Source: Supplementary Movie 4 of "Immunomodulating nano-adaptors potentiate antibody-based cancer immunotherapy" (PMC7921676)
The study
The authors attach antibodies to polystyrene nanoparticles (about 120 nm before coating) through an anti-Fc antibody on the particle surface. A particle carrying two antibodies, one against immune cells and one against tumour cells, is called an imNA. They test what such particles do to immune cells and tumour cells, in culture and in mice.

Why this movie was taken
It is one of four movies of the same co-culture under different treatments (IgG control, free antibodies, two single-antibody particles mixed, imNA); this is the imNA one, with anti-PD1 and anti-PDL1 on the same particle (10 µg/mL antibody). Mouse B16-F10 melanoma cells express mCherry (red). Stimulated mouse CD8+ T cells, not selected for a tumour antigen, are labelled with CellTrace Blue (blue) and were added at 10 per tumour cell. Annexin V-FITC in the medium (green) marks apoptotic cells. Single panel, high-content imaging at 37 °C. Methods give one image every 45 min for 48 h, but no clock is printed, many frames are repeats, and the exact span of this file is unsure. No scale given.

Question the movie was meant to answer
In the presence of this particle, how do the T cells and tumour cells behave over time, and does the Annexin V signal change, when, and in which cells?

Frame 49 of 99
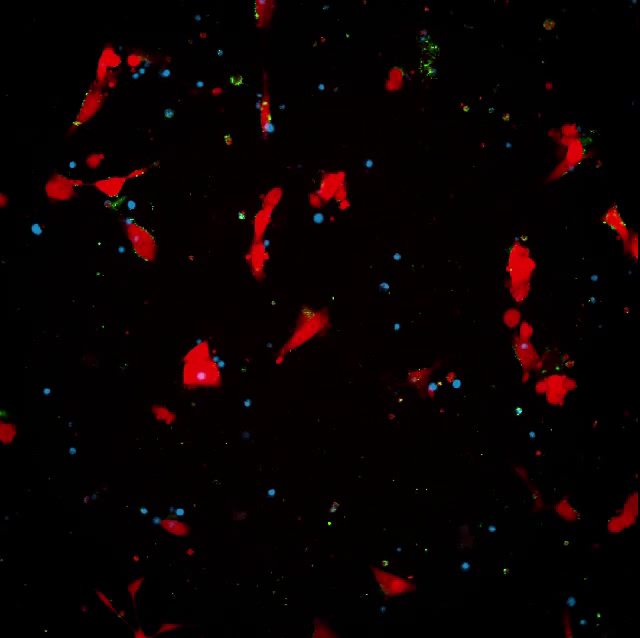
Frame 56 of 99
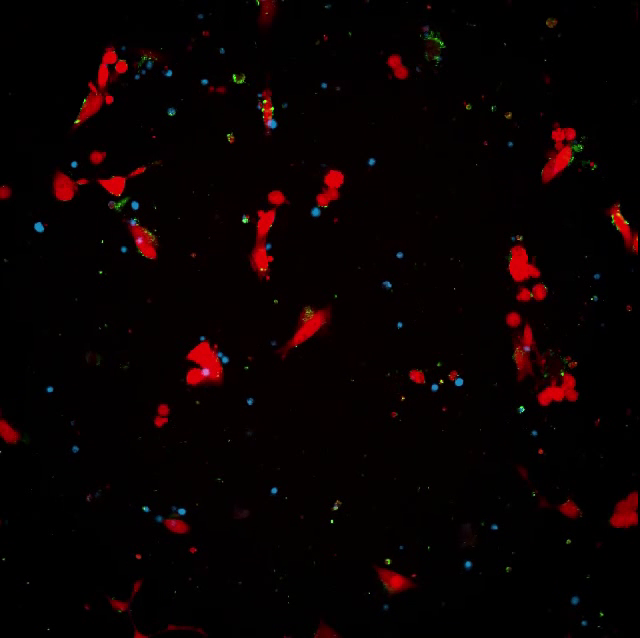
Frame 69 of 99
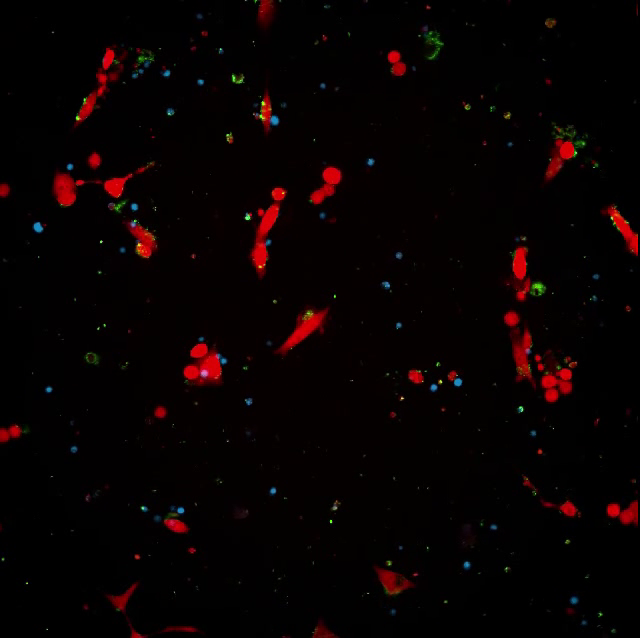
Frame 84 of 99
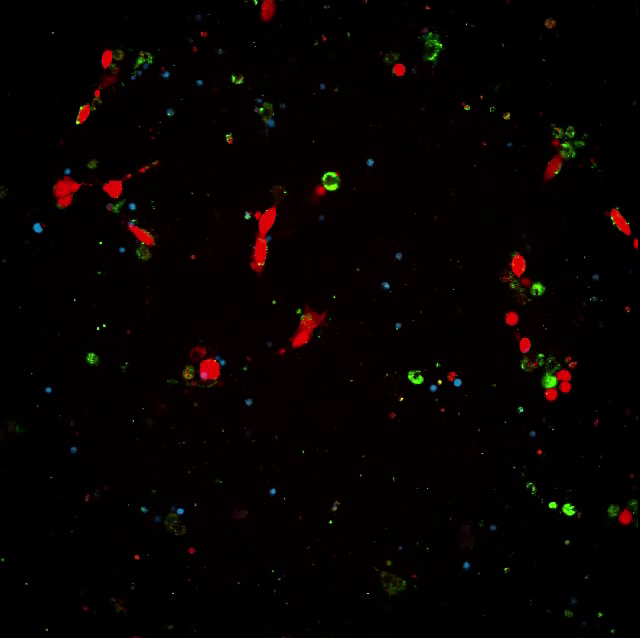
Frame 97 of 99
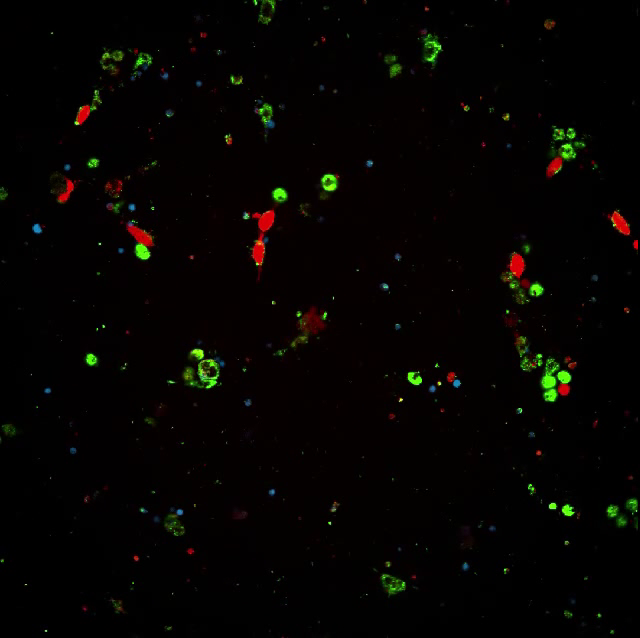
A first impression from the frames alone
Annexin V outlines one cell end, largely fades, and only later does that end rupture. Seen: the rounded end gains a strong Annexin V outline around frames 62–65 while it still holds mCherry, the outline weakens to specks at 68–79, mCherry is lost by 82, and strong Annexin V returns at 87. Known: sublethal perforin or gasdermin pores can be repaired by shedding membrane, and phosphatidylserine exposure can be transient. Inference: this end may have been hit, shed or re-internalised its exposed membrane and survived for several more images before failing. The earlier notes used it only for the order of exposure and rupture; its near-reversal is the unusual part. Rotation of a labelled patch out of focus, or an adherent fragment moving away, could mimic it.

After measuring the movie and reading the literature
Death marker flares and fades before cell ruptures
One of 21 melanoma bodies followed until they ruptured lit up with a death marker for two images, lost most of it while keeping its red contents for several more, and only then burst; whether its own membrane recovered, was shed, turned from view or was briefly covered by a dying T cell is untested.

What is not tested comes first. No pore dye, calcium or ESCRT reporter, tumour membrane tag or optical section exists here, so membrane repair, ownership of the labelled membrane and rotation out of the plane cannot be settled.

Annexin V marks phosphatidylserine on the outside of a membrane, and the paper reads it as a sign of apoptosis. One rounded melanoma body in the imNA movie breaks the simple order. Up to frame 59 it carries a few green dots. At 61 its signal rises ten-fold, holds at 64, falls 60% by 66 and about 80% by 71, while mCherry stays level to 79. At 81 mCherry is gone, and Annexin fills the body by 86. Twenty other Annexin objects keep a median within 7% of their starting level across the flare, so bleaching, scaling and whole-field focus are excluded. About twice baseline remains, so the fade is partial. Matching Fig. 3l gives about 1.1 h per image (inferred), so mCherry was held about 8 h after labelling.

It is rare: 1 of 21 scored ruptures; a second automatic hit was spill-over from a neighbour. The three other movies offer almost no Annexin on red cells, so they test nothing.

Several measurements go against the first reading. The body may not be a cell end: two cells seem to merge near 24-26 and part at 74. The label is a horseshoe with an inner arc. A T cell on its edge faded to 0.26 of its blue between 56 and 71, which 1 of 42 off-tumour T cells did. That raises the rival that dying T cell membrane or debris lay over the body, supported by two small ghosts elsewhere with the same flare and collapse. Against it, the blue haze lies above the ring and is not green. The label stays on the left side, which speaks against rotation within the plane.

I place exposure on the body's own membrane, later shed, dispersed or internalised, at about 40%; foreign material at 35%; rotation or local focus at 12%. Perforin repair is at most 10% and has no direct evidence.

The paper does not describe this; Fig. 3l follows another cell and Supplementary Fig. 11 is too coarse. The nearest result is loss of Annexin staining from rescued necroptotic cells (PMC5501695), with reversible T cell damage in B16 cells beside it (PMC8410835). What remains new is a single sequence in a single body.

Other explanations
1. Foreign Annexin-positive material (a dying T cell's membrane or debris) lay over the body and dispersed, about 35%, raised after a check. For: the T cell there fades as the label appears, and such fading is uncommon (ratio 0.26; 1 of 42 off-tumour T cells below 0.4); an inner arc suggests a closed ring of about 10 px; two unlabelled bodies away from tumour cells (main 14-19, Supplementary Movie 3 frames 5-7) flare as bright rings for one or two images and collapse. Against: the blue haze sits above the ring and has no green excess (-9 at 61); the label follows the red edge.
2. Rotation or local focus change of a labelled patch, about 12%. For: one plane, body reshapes; the upper-left share of label moves between 0.34 and 0.59. Against: the label stays on the left throughout (offset -1.7 to -4.6 px), so no turn within the plane; neighbours steady. Turning out of the plane is not excluded.
3. Lower Annexin affinity, such as repolarisation, about 5%: the reported effect of depolarisation is about 1.4-fold in Jurkat cells (PMC2653547), against a 3-5-fold fall here.
4. Noise, bleaching, scaling or duplicate frames, under 3%. The remainder is unassigned.

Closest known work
Nearest: PMC5501695 (opened by keyword): phosphatidylserine-exposing necroptotic cells given an MLKL inhibitor lose Annexin staining, by internalising it or releasing it on vesicles. Same: Annexin gained then lost. Differs: drug-induced, no T cells.
PMC8410835 (opened by keyword): CTL attack on B16F10/OVA gives reversible sublethal damage (calcium about 30 s, nuclear leakage about 49 min, damage half-life about 57 min) and death after serial hits. Same tumour line; no Annexin passages returned.
PMC6819419 (opened by keyword): review of recoverable phosphatidylserine-exposing cells and ESCRT-linked shedding.
PMC9288431 (opened): commentary on ESCRT repair of perforin lesions at T cell contacts.
PMC2653547 (opened by keyword): voltage alters Annexin V binding.
PMC13670589 (opened by keyword): B16 killing as several hits; its model assumes no repair over 48 h.
PMC9166643, PMC5310529 (search only): recovery from apoptosis.
Left as new: one single-body sequence of flare, fade and later rupture in a T cell co-culture. Searches cover open titles and abstracts only.

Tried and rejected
First measuring box missed the body; redone in checks. A transient search without a red-retention rule returned mostly moving debris, ghosts without mCherry and ruptured cells; replaced by stricter searches. At the lower threshold a check lists 10 main-movie hits: four of these are this body, the rest weaker or slower changes in other patches or cells, not inspected one by one. Of 32 two-image falls this body ranks first and second (0.36, 0.43), but the next is close at 0.44 on a much weaker patch. The second flare in a check was rejected on viewing. The automatic blue peak in a check jumped to another T cell from frame 59; fixed-window values used instead. The blue base rate in a check is rough: nearest peak within 9 px, chroma-compressed video, only 4 T cells on tumour. Red area after 66 is unreliable, so no shrinkage is claimed. A 45 min clock for this file was rejected for about 1.1 h per distinct image.

